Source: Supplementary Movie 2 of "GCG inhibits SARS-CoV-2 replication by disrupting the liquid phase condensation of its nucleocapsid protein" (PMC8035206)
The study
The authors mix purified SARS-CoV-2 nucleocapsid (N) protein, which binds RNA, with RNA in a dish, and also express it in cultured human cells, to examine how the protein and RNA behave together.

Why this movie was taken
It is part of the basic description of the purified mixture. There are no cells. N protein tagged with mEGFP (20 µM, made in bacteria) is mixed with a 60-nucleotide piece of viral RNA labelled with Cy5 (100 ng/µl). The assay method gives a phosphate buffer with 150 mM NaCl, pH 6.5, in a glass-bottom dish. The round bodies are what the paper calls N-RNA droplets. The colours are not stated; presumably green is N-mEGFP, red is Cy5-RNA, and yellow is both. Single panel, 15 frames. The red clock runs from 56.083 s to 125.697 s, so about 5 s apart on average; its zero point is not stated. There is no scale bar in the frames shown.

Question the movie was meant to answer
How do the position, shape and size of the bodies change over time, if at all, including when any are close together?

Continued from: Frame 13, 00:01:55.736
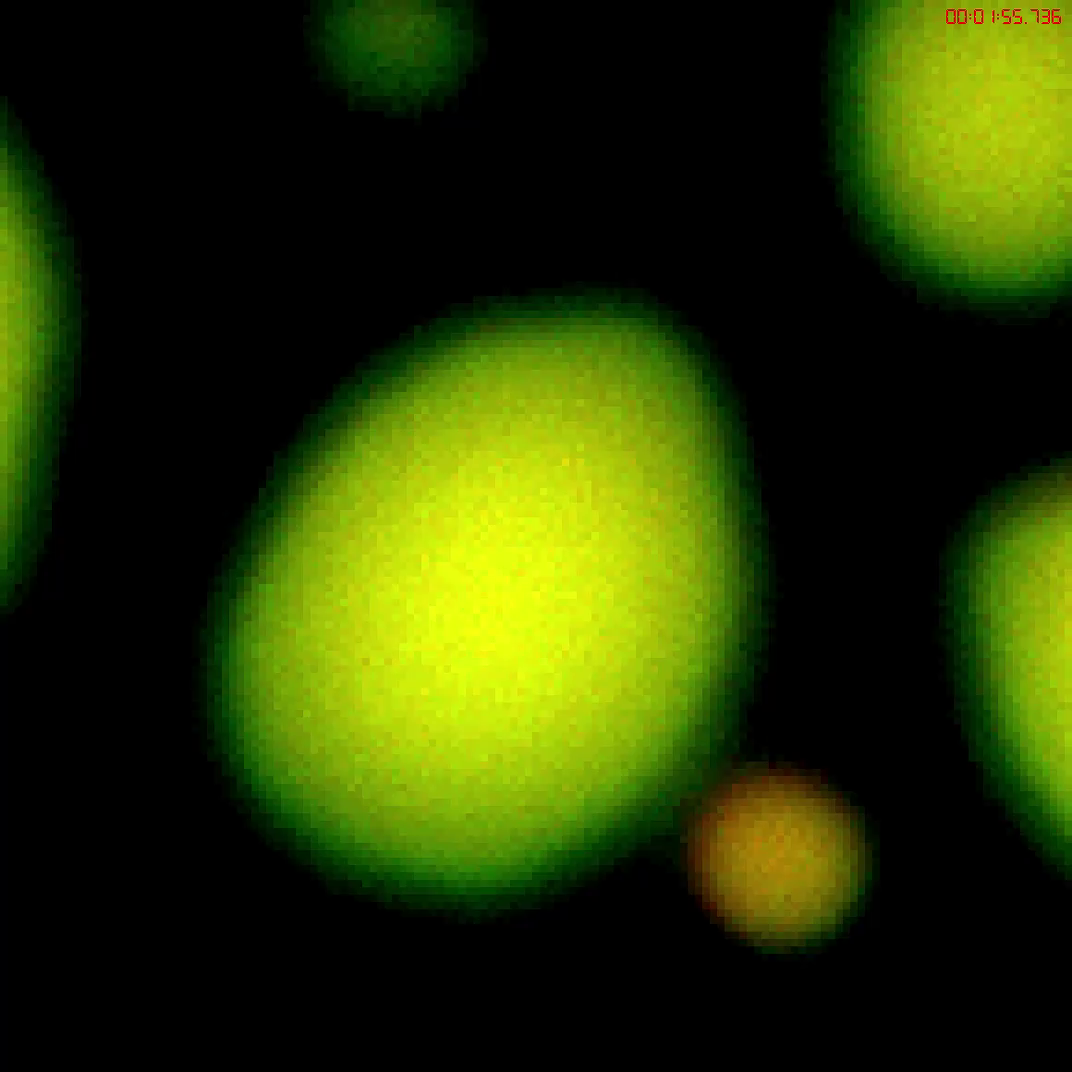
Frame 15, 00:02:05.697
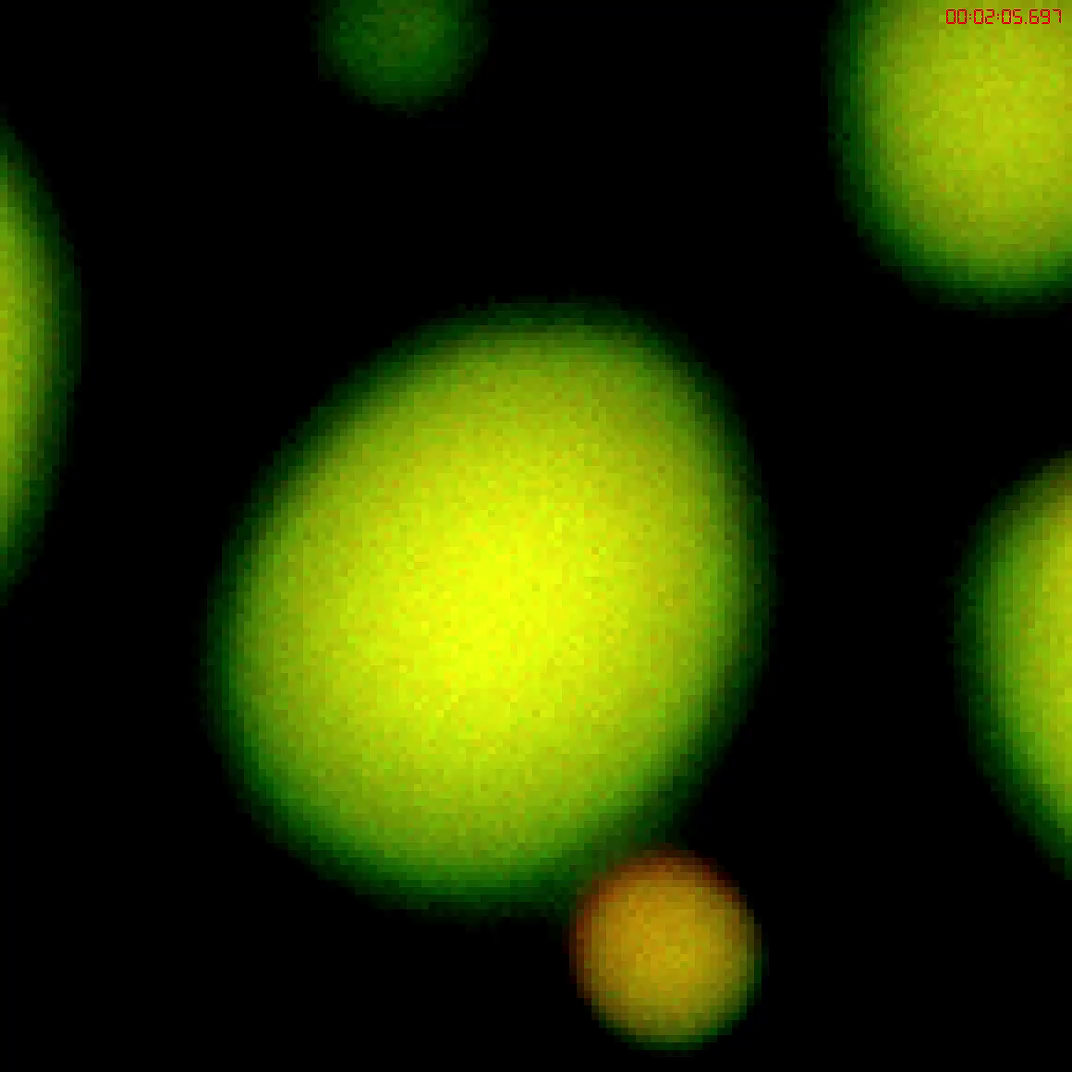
The small RNA-skewed N-RNA droplet is still mobile and has not fused. It travels about half its width or more per interval round the large body's edge between 116 and 126 s, staying circular and widening only slightly. The faint N signal in the angle between them travels with it, leaving no tether at its earlier positions, so it is probably overlapping out-of-focus light rather than a bridge. At 121 s N and RNA crescents lie on opposite sides, as expected if it moved between channel exposures. A height difference or a film of dilute solution probably still keeps the dense phases apart. Its remaining RNA skew resembles the first newcomer's before that droplet settled and lost it. Height therefore remains the likeliest cause, although an RNA-richer composition stays open because the droplet is now bright and sharp-edged.

The neighbour drawn toward the field's edge shows a brief RNA-dominated patch at 121 s, much reduced by 126 s without lasting brightening in either label. Another droplet probably passed by or above it; a merger is not shown.

The large merged body is now a smooth oval, about 1.2 times as long as wide: its narrow end retracts again and the flank beside it rounds out. The edge neighbours also retract slightly. About a minute after a neck that opened within 5 s, surface tension is still rounding it, as in a viscous liquid, probably slowed by the glass, rather than a set gel.

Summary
N protein dimers and short RNA probably hold each other in a dense phase through many weak, reversible contacts. N-mEGFP and Cy5-RNA share the bright bodies throughout, with little signal between them at this display setting. Surface tension drives the main changes. Two neighbouring droplets, separate at 56 s, share a broad neck by 61 s. The merged body then relaxes slowly, from a pear at 66–76 s to an egg by 86 s and a smooth oval at 126 s; its length-to-width ratio falls from about 2.1 at 61 s to 1.5 at 86 s and 1.2 at 126 s. Another pair bridges at 101 s, has a broad neck by 106 s and loses its waist by about 116 s. Two further mergers are likely, but each involves a partner or contact not seen. A newcomer wanders, probably settles on the glass near 81 s, and is larger and brighter by 96 s. A thin, dim body gains signal late in the movie, probably by thickening. A small droplet reaches the large body's edge by 111 s, travels round it and remains circular, apparently unfused, at 126 s.

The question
The movie answers clearly that the bodies move, fuse and change shape. Suspended droplets drift, while those probably held by the glass barely move. Close neighbours can coalesce (56–61 s; 101–106 s), and their joined outlines round up over tens of seconds (66–126 s), as liquids do and a set gel would not. Closeness is not sufficient, since the small droplet stays separate from 111 to 126 s. Size is answered partly: merging makes larger bodies, but wetting, focus and the field edge prevent volume measurement. Viscosity, surface tension and molecular exchange are not measured, and 70 s cannot show whether the droplets later harden.

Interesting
The neck opens in under 5 s, yet rounding is unfinished after a minute. Drag from the glass, high viscosity or some elasticity could explain this. Slow fusion is known elsewhere: N droplets with polyC RNA took about 90 s to round up (PMC8553124). The difference is clear, its cause is not; compare fusion on passivated glass or between suspended droplets held in optical traps.

Mobile droplets look RNA-skewed, whereas probably glass-held ones have N-dominated rims. The newcomer lost its skew as it settled, and settled bodies share nearly one N-to-RNA relation in which RNA vanishes wherever N is weak. This favours height above the focal plane for the skew and a display cut-off for the rims over different compositions, with motion between exposures adding one-sided crescents. A truly different RNA-to-N ratio, or N adsorbed to glass, is not excluded; simultaneous two-channel z-stacks with calibration beads and swapped dyes would test it.

The small droplet travels round the large body without fusing. Height separation or a draining film is most likely; surface charge from unequal N and RNA is a guess. Fast 3D imaging would show whether they touch, and varying salt or the RNA-to-N ratio would test charge.

